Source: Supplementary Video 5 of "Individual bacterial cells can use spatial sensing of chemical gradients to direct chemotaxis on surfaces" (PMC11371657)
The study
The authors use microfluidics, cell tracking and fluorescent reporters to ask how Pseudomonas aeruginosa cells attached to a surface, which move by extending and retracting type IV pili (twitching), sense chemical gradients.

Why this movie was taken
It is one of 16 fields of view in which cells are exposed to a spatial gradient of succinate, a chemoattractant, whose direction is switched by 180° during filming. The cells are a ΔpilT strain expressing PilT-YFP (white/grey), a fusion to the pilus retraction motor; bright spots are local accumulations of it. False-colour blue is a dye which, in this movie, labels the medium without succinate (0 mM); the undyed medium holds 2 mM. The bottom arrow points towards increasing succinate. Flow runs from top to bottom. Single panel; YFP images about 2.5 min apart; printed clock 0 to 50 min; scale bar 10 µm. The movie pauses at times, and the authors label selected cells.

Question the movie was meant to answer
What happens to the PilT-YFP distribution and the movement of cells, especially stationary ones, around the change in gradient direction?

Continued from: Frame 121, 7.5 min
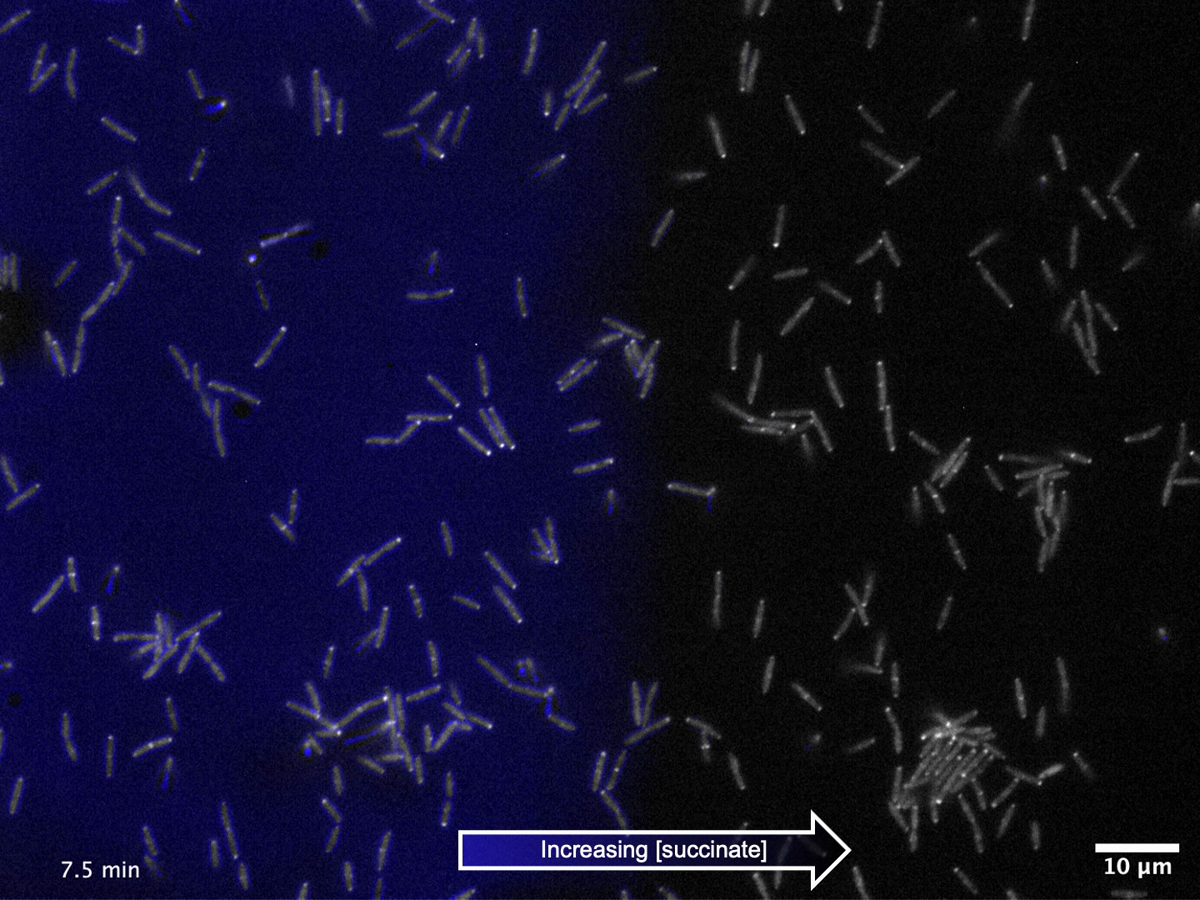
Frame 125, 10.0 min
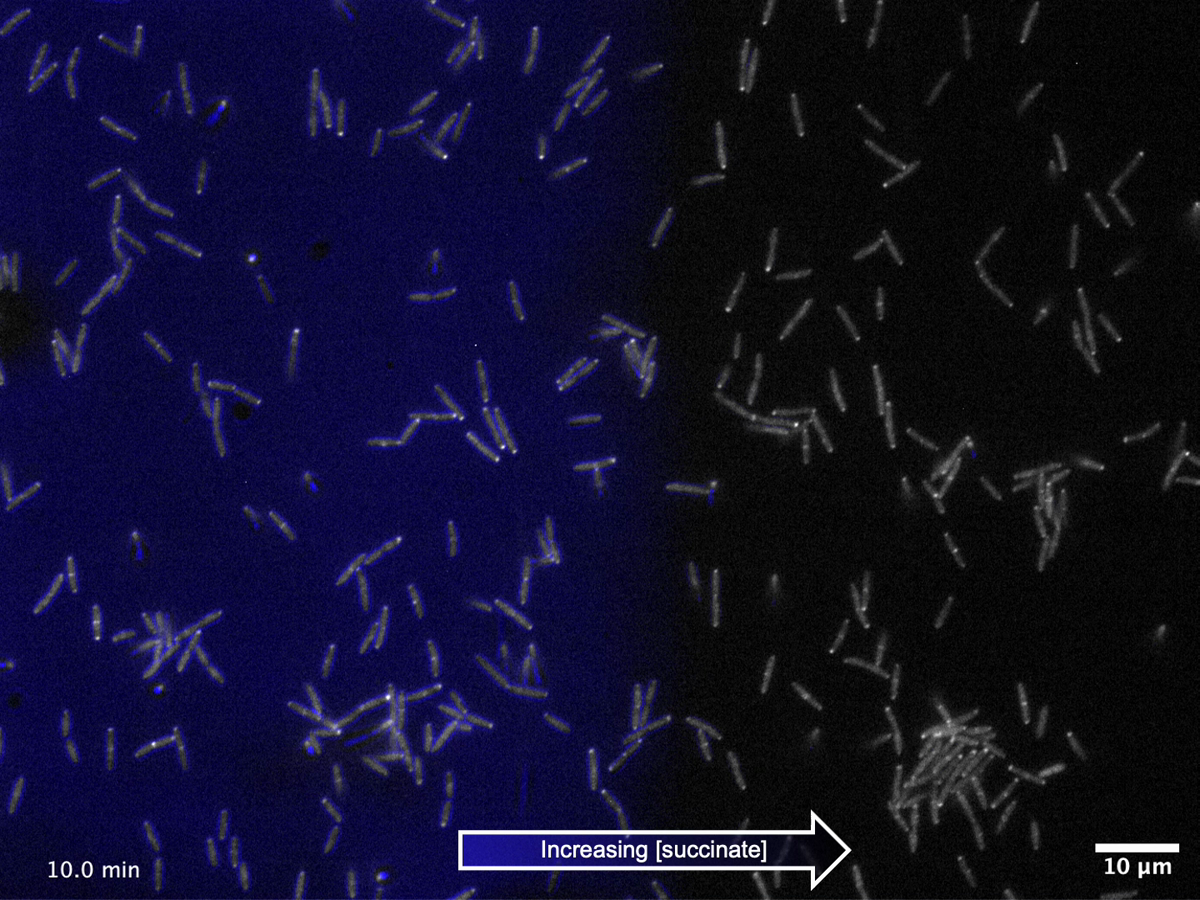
Twitching cells still differ in heading, though more isolated rods go up the original gradient than down it (five against two), and polarity is persisting in the best-tracked cells. The isolated succinate-side cell advances nearly another 3 µm with its bright PilT-YFP pole leading, now heading slightly down-gradient as well as downstream, so a stable motor pole does not by itself mean movement toward succinate. The lone rod beside the dyed-side pair gains about another micrometre toward its bright pole. The creeping cell barely advances yet keeps its bright up-gradient pole.

Deep in the succinate-free stream, a rod with a bright upstream pole swings its dim end several micrometres into line with the flow, as expected if the bright end is better anchored.

In the debris-carrying cell, the down-gradient spot has dimmed again, which favours a focus change or brief fluctuation over lasting repolarisation. The dye edge has also drifted back by nearly 3 µm, so nearby cells probably experience small concentration changes even before the switch.

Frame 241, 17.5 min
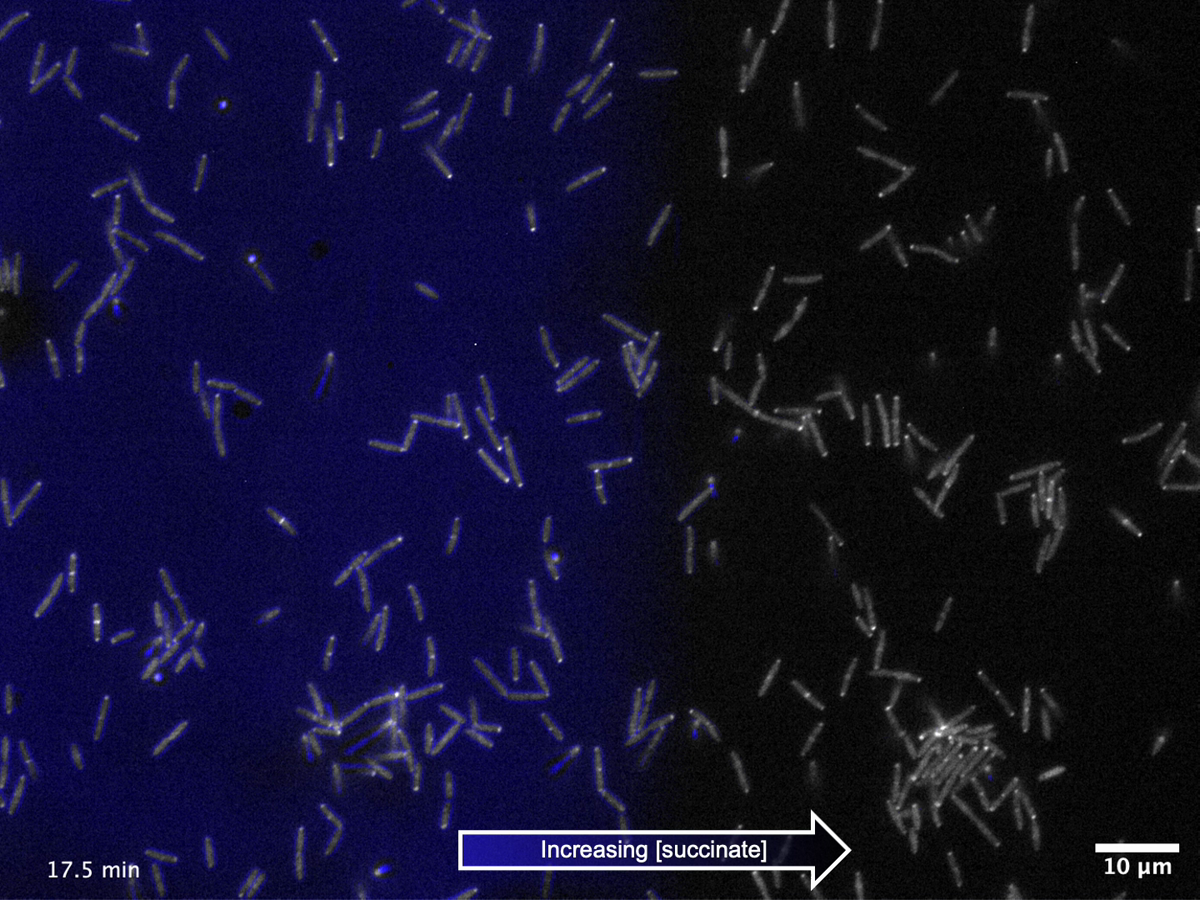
Cells that travel under the original gradient go mostly toward succinate: over the first 17.5 min, 24 of the isolated rods followed make a net shift up the gradient and 5 down it. The bias is clear even deep in the succinate-free stream, where the dye looks uniform. Flow adds a downstream component, and most clustered cells stay put. Among the dyed-side rods with bright downstream poles, one of the side-by-side pair slides about 4 µm bright-pole-first while its partner stays. Their formerly lone neighbour also advances roughly 3 µm. A polar PilT-YFP cluster thus accompanies both travel and standstill. Intermittent pilus attachment could explain that, with flow possibly assisting.

The creeping dyed-side cell keeps its up-gradient motor pole and gains about 2 µm, mostly in the last 5 min, so its pulling is probably episodic.

The debris-carrying cell swings its free end downstream by about 45°, as expected if flow turns a rod anchored at its debris-bearing pole. It now spans less of the gradient, weakening any comparison along its body. Beyond the dye edge, an end-to-end pair slides side by side, perhaps by twitching. I see no coordinated PilT relocation.

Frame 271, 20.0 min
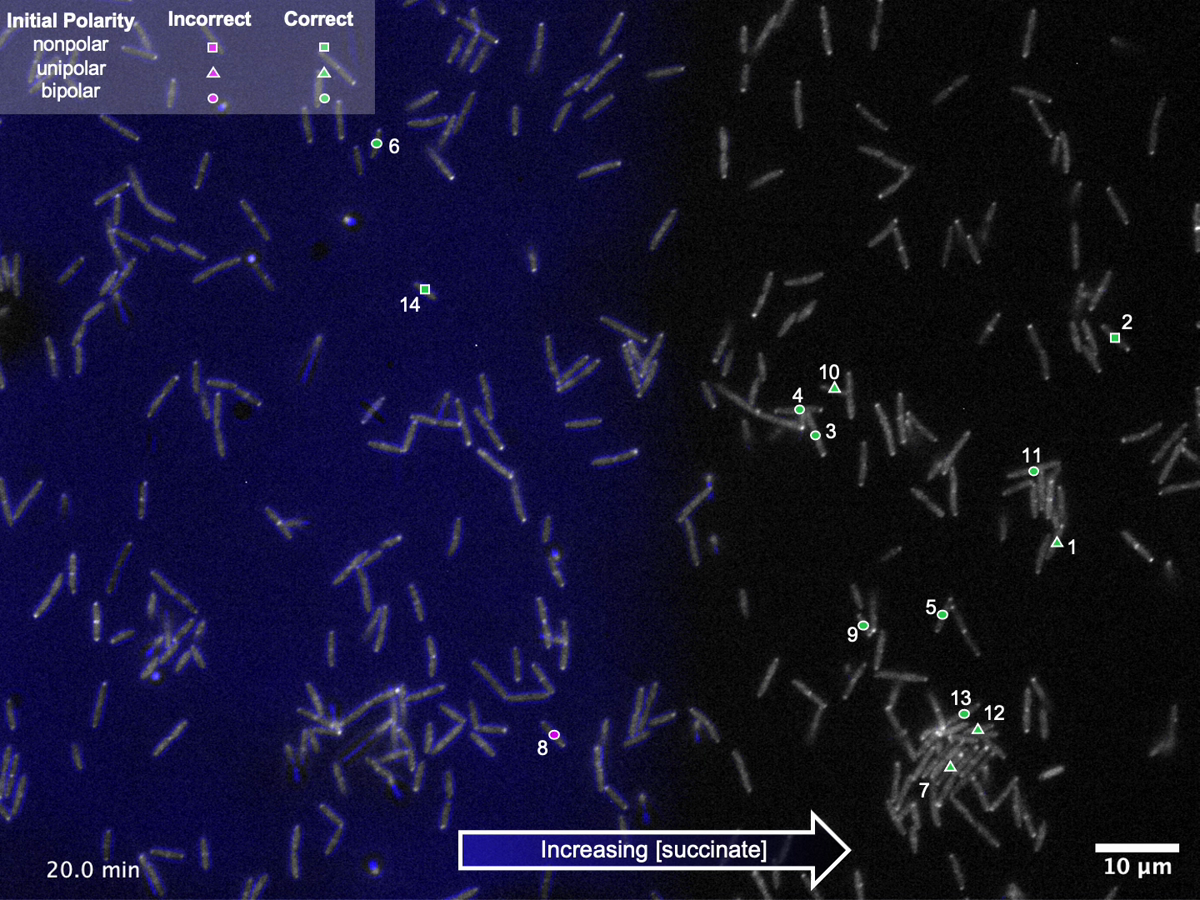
Twitching continues under the original gradient without any sudden change. The dyed-side rod that had already left its pair slides about 4 µm farther, bright pole leading, while its partner still stands in place with a bright pole of its own. The two neighbours share orientation and gradient, so their difference probably lies in pilus attachment rather than sensing, although flow may help the mover. The creeping cell gains another 0.7 µm or so toward succinate and keeps its bright up-gradient pole. Polar spots remain about as common and as bright as over the preceding minutes, so there is no sign of coordinated PilT loss.

The authors now mark 14 cells: eight initially bipolar, four unipolar and two nonpolar. Thirteen are scored correct and one, cell 8, incorrect, presumably for PilT relocation after the coming switch; no such response is visible yet. Cell 2 is classed as nonpolar although it has had a clear downstream spot since at least 10 min, so their threshold must differ from the eye's. Several marked cells sit in clumps, and some lie 50–60 µm from the half-dye point on the succinate-rich side, so the authors evidently count responses well outside the visible fade.

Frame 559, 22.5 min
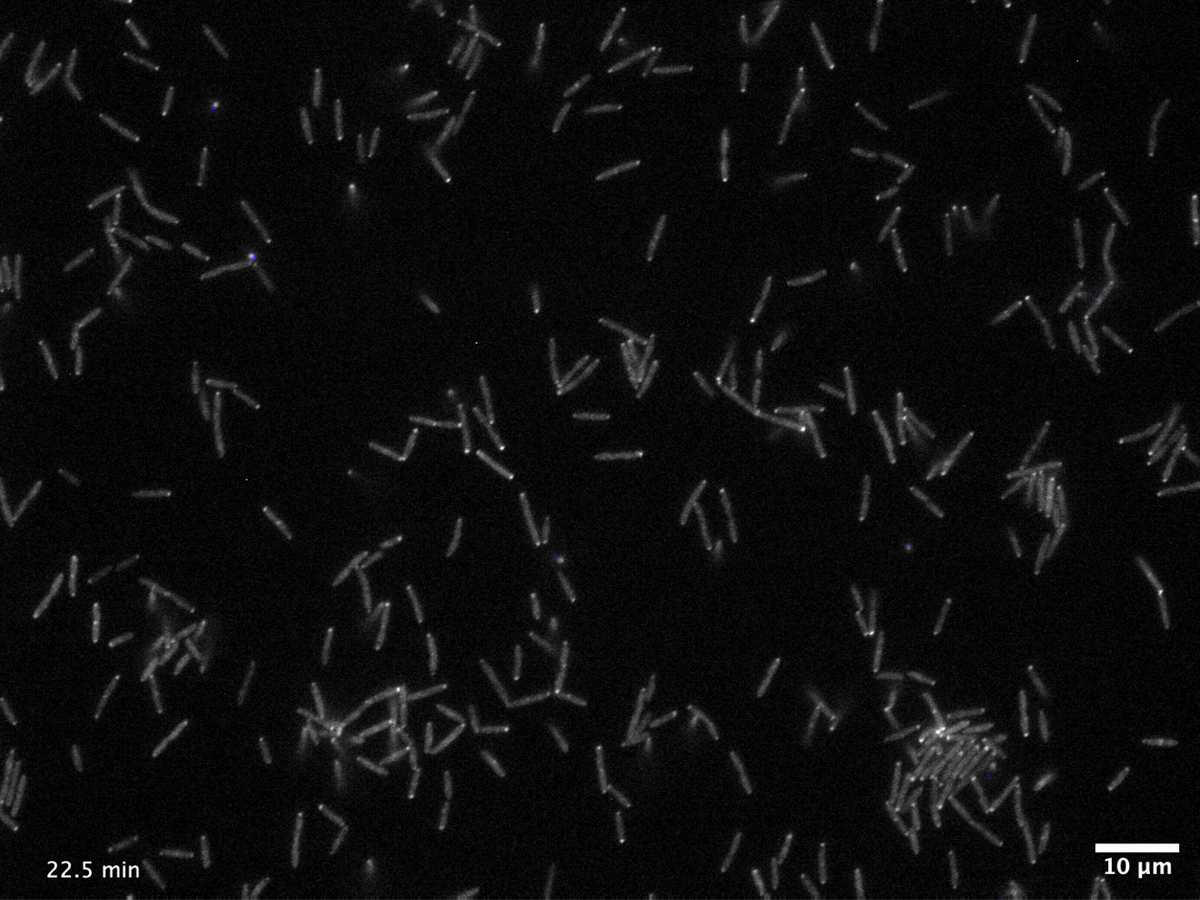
The cells have probably lost their spatial gradient for the moment. The dye has cleared from the whole field while a few stained specks still show, so the undyed 2 mM stream has most likely filled the view partway through the switch; the arrow is gone too. If so, cells in the former succinate-free stream have just had a rise in succinate over time, while those deep in the 2 mM stream have had little change, a contrast that could help separate temporal from spatial sensing.

The marked cells stay largely in place, including 1, 3, 4 and 11 in their clusters. Their polarity is still the old one: cell 1 keeps its brighter PilT-YFP spot at the upstream pole on the former up-gradient side, nearly twice its mid-cell signal, and cell 2 keeps the downstream spot it has carried since at least 10 min, about twice as bright as its other pole. Losing the gradient has therefore not yet moved the motor in these cells. The dyed-side rod that left its pair slides another 3 µm bright-pole-first, and several rods newly join clusters on the former succinate side, by twitching or attachment. I see no coordinated repolarisation.

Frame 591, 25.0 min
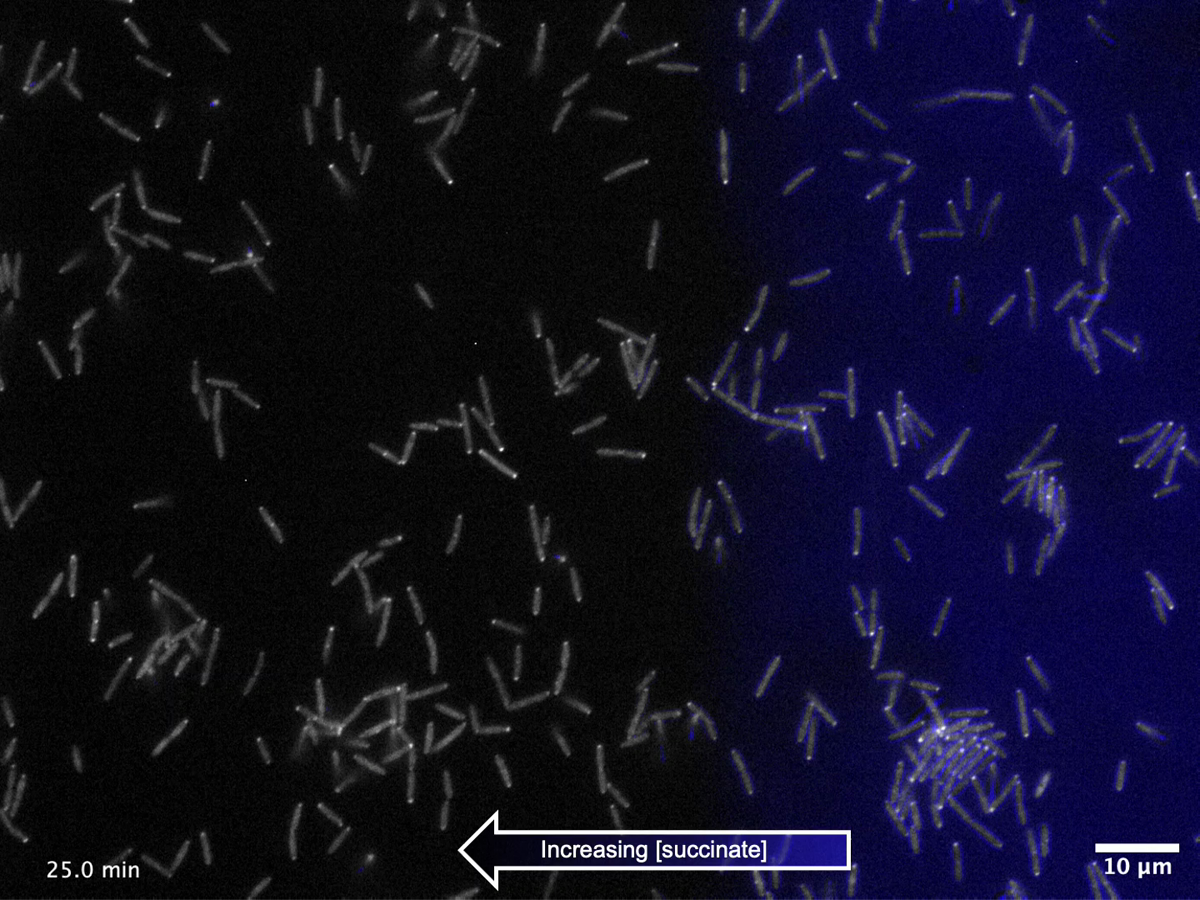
The gradient now points the other way, with little immediate change in behaviour: the succinate-free stream covers the former succinate side, including the dense clump. This supports the reading that undyed 2 mM medium filled the field at 22.5 min. The dye's fade is about 29 µm wide, much broader than before, so the new gradient is probably still settling. Cells now deep under dye have just lost succinate, while those on the opposite side have probably stayed near 2 mM after their rise. Similar relocation on both sides would therefore argue against a purely temporal trigger.

Most clustered cells hold their places and keep prominent polar PilT-YFP spots, and cells 1 and 2 are still brighter at the poles that now face down the gradient. The creeping cell, which gained roughly half a micrometre per interval while its bright pole faced succinate, has almost stopped now that this pole faces away, though it keeps the spot. Beyond the new dye edge, one lone rod advances about 4 µm downstream with its brighter pole leading, probably by pilus retraction with possible help from flow. An end-to-end pair farther into the dye now lies side by side, the upper cell having slid about 2 µm toward its bright pole. Neither movement runs mainly up the new gradient, and I see no coordinated PilT switch yet.

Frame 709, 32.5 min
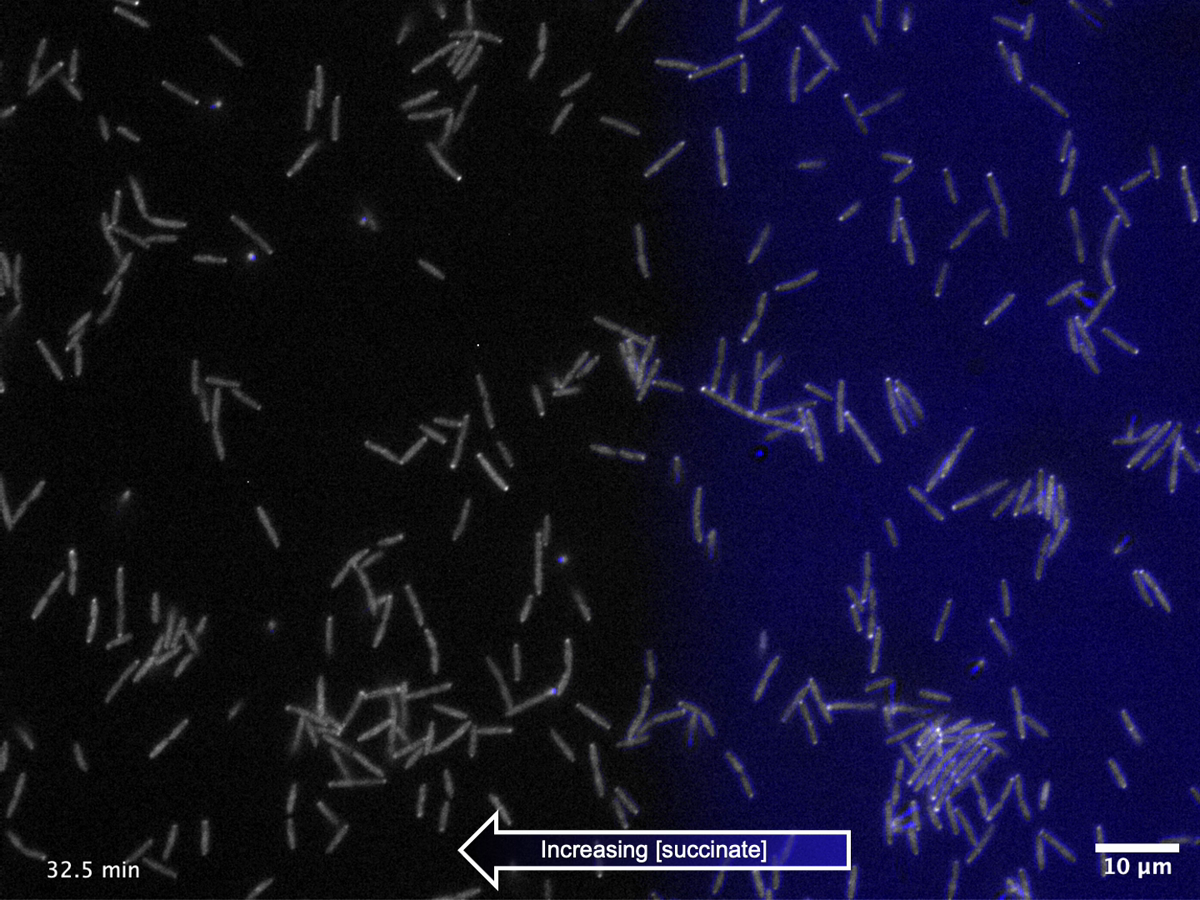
Cells on the succinate-poor side now move up the reversed gradient, the first clear sign since the switch. Among isolated rods there that shift noticeably along it, four go toward succinate and none away, whereas those on the undyed side and in the fade mostly still drift the old way (seven against three). A tilted rod well inside the dye glides about 5 µm up-gradient with its surface-bound pole leading. A steep rod beside the chain gains about 4 µm, a short rod ahead of the chain crosses the fade by about 4 µm, and beside the dense clump what appears to be one rod travels about 5 µm between 30 and 32.5 min, bright pole in front. The chain's bright PilT-YFP end advances nearly 2 µm. These paths cross the flow, so pilus retraction explains them better than drag.

A PilT switch also becomes visible in initially unipolar cell 10, which has shifted less than 2 µm: its brighter spot is at the down-gradient pole at 30 min and at the up-gradient pole at 32.5 min. The former creeping cell does not switch. It divides between 27.5 and 30 min, and the daughter with the old bright pole keeps it facing down-gradient. At the upstream end of the field one rod even slides down-gradient. The dye edge moves about 8 µm toward the succinate side, mostly in the first 2.5 min, so nearby cells also felt succinate fall over time, which confounds spatial sensing there.

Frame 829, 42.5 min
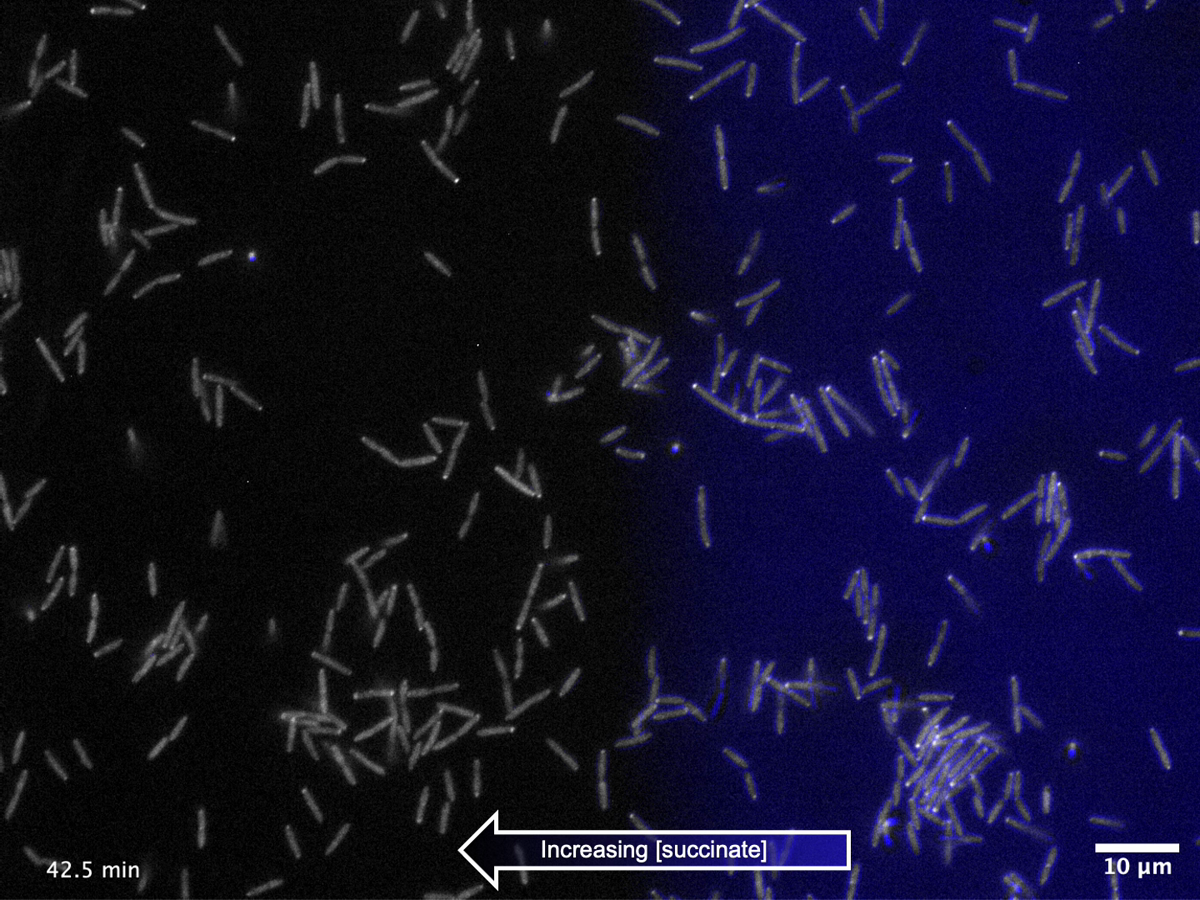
PilT redistribution toward the new up-gradient pole can now be followed in marked cells, and several cells on the succinate-poor side keep travelling that way. Cell 10 holds its new bright pole at 35.0 and 37.5 min and then travels with that end in front, gaining about 5 µm toward succinate over the interval. A relocation thus came before sustained movement. In cell 1, which stays in its cluster, the spot at the former up-gradient pole fades until the two poles are about equal by 40 min and a spot appears at the pole now facing succinate. Cell 12, in the dense clump, also shows an up-gradient spot at 40.0 min, less certain because neighbours touch it.

Near the clump, a rod lying along the gradient advances about 5 µm toward succinate with its bright pole in front. About 50 µm inside the dye, one of a small group appears to gain roughly 7 µm the same way, bright pole leading. The steep rod beside the chain moves about 2 µm up-gradient and 3 µm upstream, its leading pole now very bright; movement against the flow points to pilus retraction rather than drag.

The chain's bright end creeps only about 1 µm, while the dye edge shifts about 2 µm the same way. That cell probably felt succinate fall yet did not reverse, which mildly favours spatial over purely temporal sensing. Many clustered and succinate-side cells stay put.

